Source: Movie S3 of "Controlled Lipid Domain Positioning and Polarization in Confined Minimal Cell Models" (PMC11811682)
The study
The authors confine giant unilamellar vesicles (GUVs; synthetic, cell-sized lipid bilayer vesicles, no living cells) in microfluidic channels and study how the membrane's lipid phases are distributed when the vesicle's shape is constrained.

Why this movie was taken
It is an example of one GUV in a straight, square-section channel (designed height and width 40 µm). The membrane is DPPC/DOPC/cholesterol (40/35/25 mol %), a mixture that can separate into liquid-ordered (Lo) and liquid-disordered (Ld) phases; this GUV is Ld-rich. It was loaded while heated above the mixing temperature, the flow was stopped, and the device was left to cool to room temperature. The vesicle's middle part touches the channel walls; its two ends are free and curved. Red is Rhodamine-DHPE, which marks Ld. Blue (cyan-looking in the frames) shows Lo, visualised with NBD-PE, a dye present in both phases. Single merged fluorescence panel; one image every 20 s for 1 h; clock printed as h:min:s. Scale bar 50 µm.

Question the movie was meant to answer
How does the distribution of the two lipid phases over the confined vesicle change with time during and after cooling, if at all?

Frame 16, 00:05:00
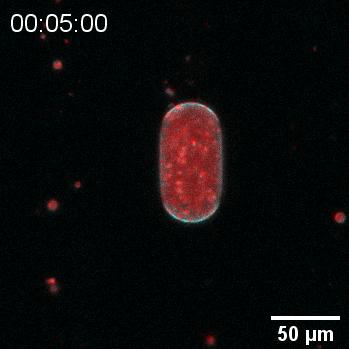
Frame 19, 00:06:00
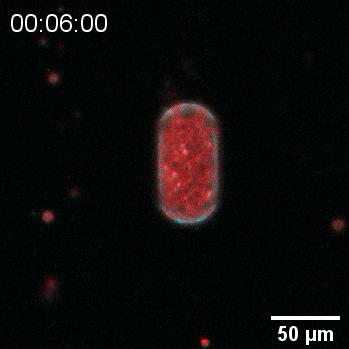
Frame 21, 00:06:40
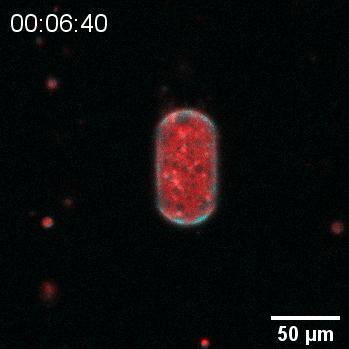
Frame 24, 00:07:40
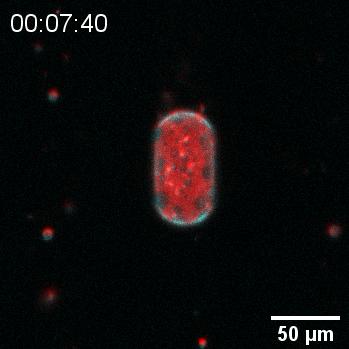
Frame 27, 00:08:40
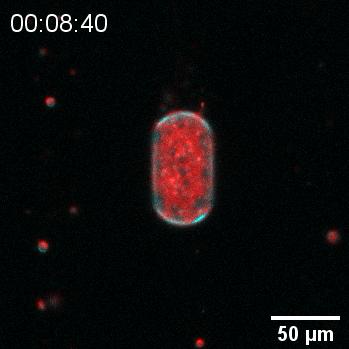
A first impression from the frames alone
The stiffer minority Lo phase ends on the curved free caps, and Ld on the flat middle. Seen: scattered Lo domains (5:00-6:00) become two complete Lo caps with nearly straight boundaries where the membrane leaves the walls (near cap 34:40, far cap 56:20). End domains are larger almost from the first appearance. Known: Lo is usually stiffer in bending, so curvature sorting alone would send it to flat membrane, while line tension favours short boundaries. Inference: boundary length on a dome, or wall contact favouring Ld, outweighs bending at this roughly 20 µm radius. The early size bias suggests that nucleation or merging is also faster on unsupported membrane.

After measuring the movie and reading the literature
Minority lipid phase gathers at vesicle's free ends
In a channel-squeezed artificial vesicle the scarcer lipid phase ends up on the free rounded ends, as the authors report; vesicles where the other phase is scarcer usually show the reverse pattern, so the stiff phase's place on curved ends is mostly not a preference of that phase.

The tests that would settle the cause, namely confocal stacks, different wall coatings, and measured line tension or adhesion, cannot be run on these files. One test that could be run, early domain size in the pillar movie, came out against the reader: 0 of 4 vesicles showed larger outer domains at onset, though the detector missed some rim domains.

The observation itself is real. In this one Ld-rich vesicle the Lo domains end as two caps; the lower closes by 34:40, the upper by about 56:00, and almost none of the projected middle is then classified Lo. The side walls seen edge-on lose Lo too. A few Lo spots persist on the flat faces. Cyan at the lower tip before 5:00 is not evidence, since it precedes visible domains.

The reader asked why the stiff phase should choose curved ends. Mostly it does not. In both Lo-rich vesicles of Movie S1 the softer Ld phase takes the caps (2 of 2; one of four caps incomplete). In the pillar movie, 13 of 16 lobes of four Ld-rich vesicles are clearly Lo, and Figure 5 shows both outcomes. The paper states this as its central claim, and Figure 2C is this vesicle. The boundary-length half of the reader's inference matches the authors; the Ld-favouring-wall half is not supported as the main cause.

The rule is a tendency. In the authors' table 54 of 82 vesicles follow it, 20 go the other way and 8 are unpolarised. Eighteen of the 20 exceptions put Lo at the poles. The switch therefore lies near 39% Ld, but correcting for rounded ends gives 41-43% with limits touching 50%, and tip Lo is overestimated by the authors' own account. A weak phase bias remains possible. Figure S4 also shows minority domains left on side walls.

The early size bias is weaker than first read. In this vesicle cap domains have larger median radii at 5:40 and 6:00, but the result depends on threshold and rests on 7 to 13 cap domains. One Lo-rich vesicle shows a continuous off-wall band beside a fine pattern on the wall in its first demixed frame. Faster coarsening away from walls is an inference; no motion was measured. What is left as new is small and uncertain.

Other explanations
(1) Lo prefers caps, or walls prefer Ld, as main cause: about 3%. Against: 2 of 2 S1 vesicles reverse it; Lo spots remain on the flat wall. No coating test exists.
(2) A weak Lo-to-cap (or Ld-to-wall) bias added to the minority rule: about 25%. For: 18 of 57 Ld-minority vesicles have Lo poles, versus 2 of 25 the other way; switch at 38-40% Ld, not 50%. Against: correcting for rounded ends gives 41-43% with upper limits 49-50%; the authors say tip Lo is overestimated; the phase ratio changes on cooling.
(3) Bending sorting sends stiff Lo to flat membrane as main driver: under 3%, opposite to the main movie and to S5.
(4) Merged-colour artefact for the end state: under 1%; caps are also dark in S4. For early cyan: likely.
(5) The early size bias is chance, focus or regional choice: about 50%, given threshold dependence and no repeat in 4 pillar GUVs.

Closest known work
PMC11811682 (source, opened): same observation, same vesicle, same main explanation; nothing in the headline is left as new. Left over: a threshold-dependent early size bias in one Ld-rich vesicle, a qualitative parallel in one Lo-rich vesicle, and an unproven crossover below 50%. The paper's ref 17 (described in the source, not opened) already reports the minority phase leaving flat walls in one compressed GUV. PMC3565373 (opened in passages): theory of adhesion-driven composition differences between bound and unbound membrane; bears on rivals 1 and 2, but rests on phase-specific affinity, not minority status. PMC7474073 and PMC5394915 (search openings only, not opened): curvature-guided phase placement, on scaffolds or in a model. PMC5579110 (opening only): coarsening simulated on a sphere and a dumbbell. Searches for wall-slowed coarsening found no direct match in the searchable set, which does not show that none exists.

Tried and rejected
Early size bias in the pillar movie S6: came out against. At each vesicle's earliest scored frames no outer-versus-centre difference; of 31 comparisons two reach p below 0.05, in opposite directions (UL frame 33, centre larger, p 0.042; R2 frame 52, well after onset, outer larger, p 0.018). The detector missed some large dark rim domains visible by eye (R1 frame 44, LL frame 37), so it is insensitive there. The outer zone was set by radius and does not isolate free lobes.
Early Lo at the bottom cap as sorting: rejected, bias exists from frame 1. Crossover in Table S2 as proof of phase preference: rejected after geometric correction. Threshold 0.3 in a check stopped on an empty group. S2: the 'free' piece includes edges and ends joined, one vesicle, one threshold; flat pieces also grow to 8.7 um median width by 6:20, so flat membrane is slowed or fragmented rather than frozen. Not run: domain mobility on wall versus free membrane (20 s frames too coarse), confocal hidden faces, wall coatings, line tension.

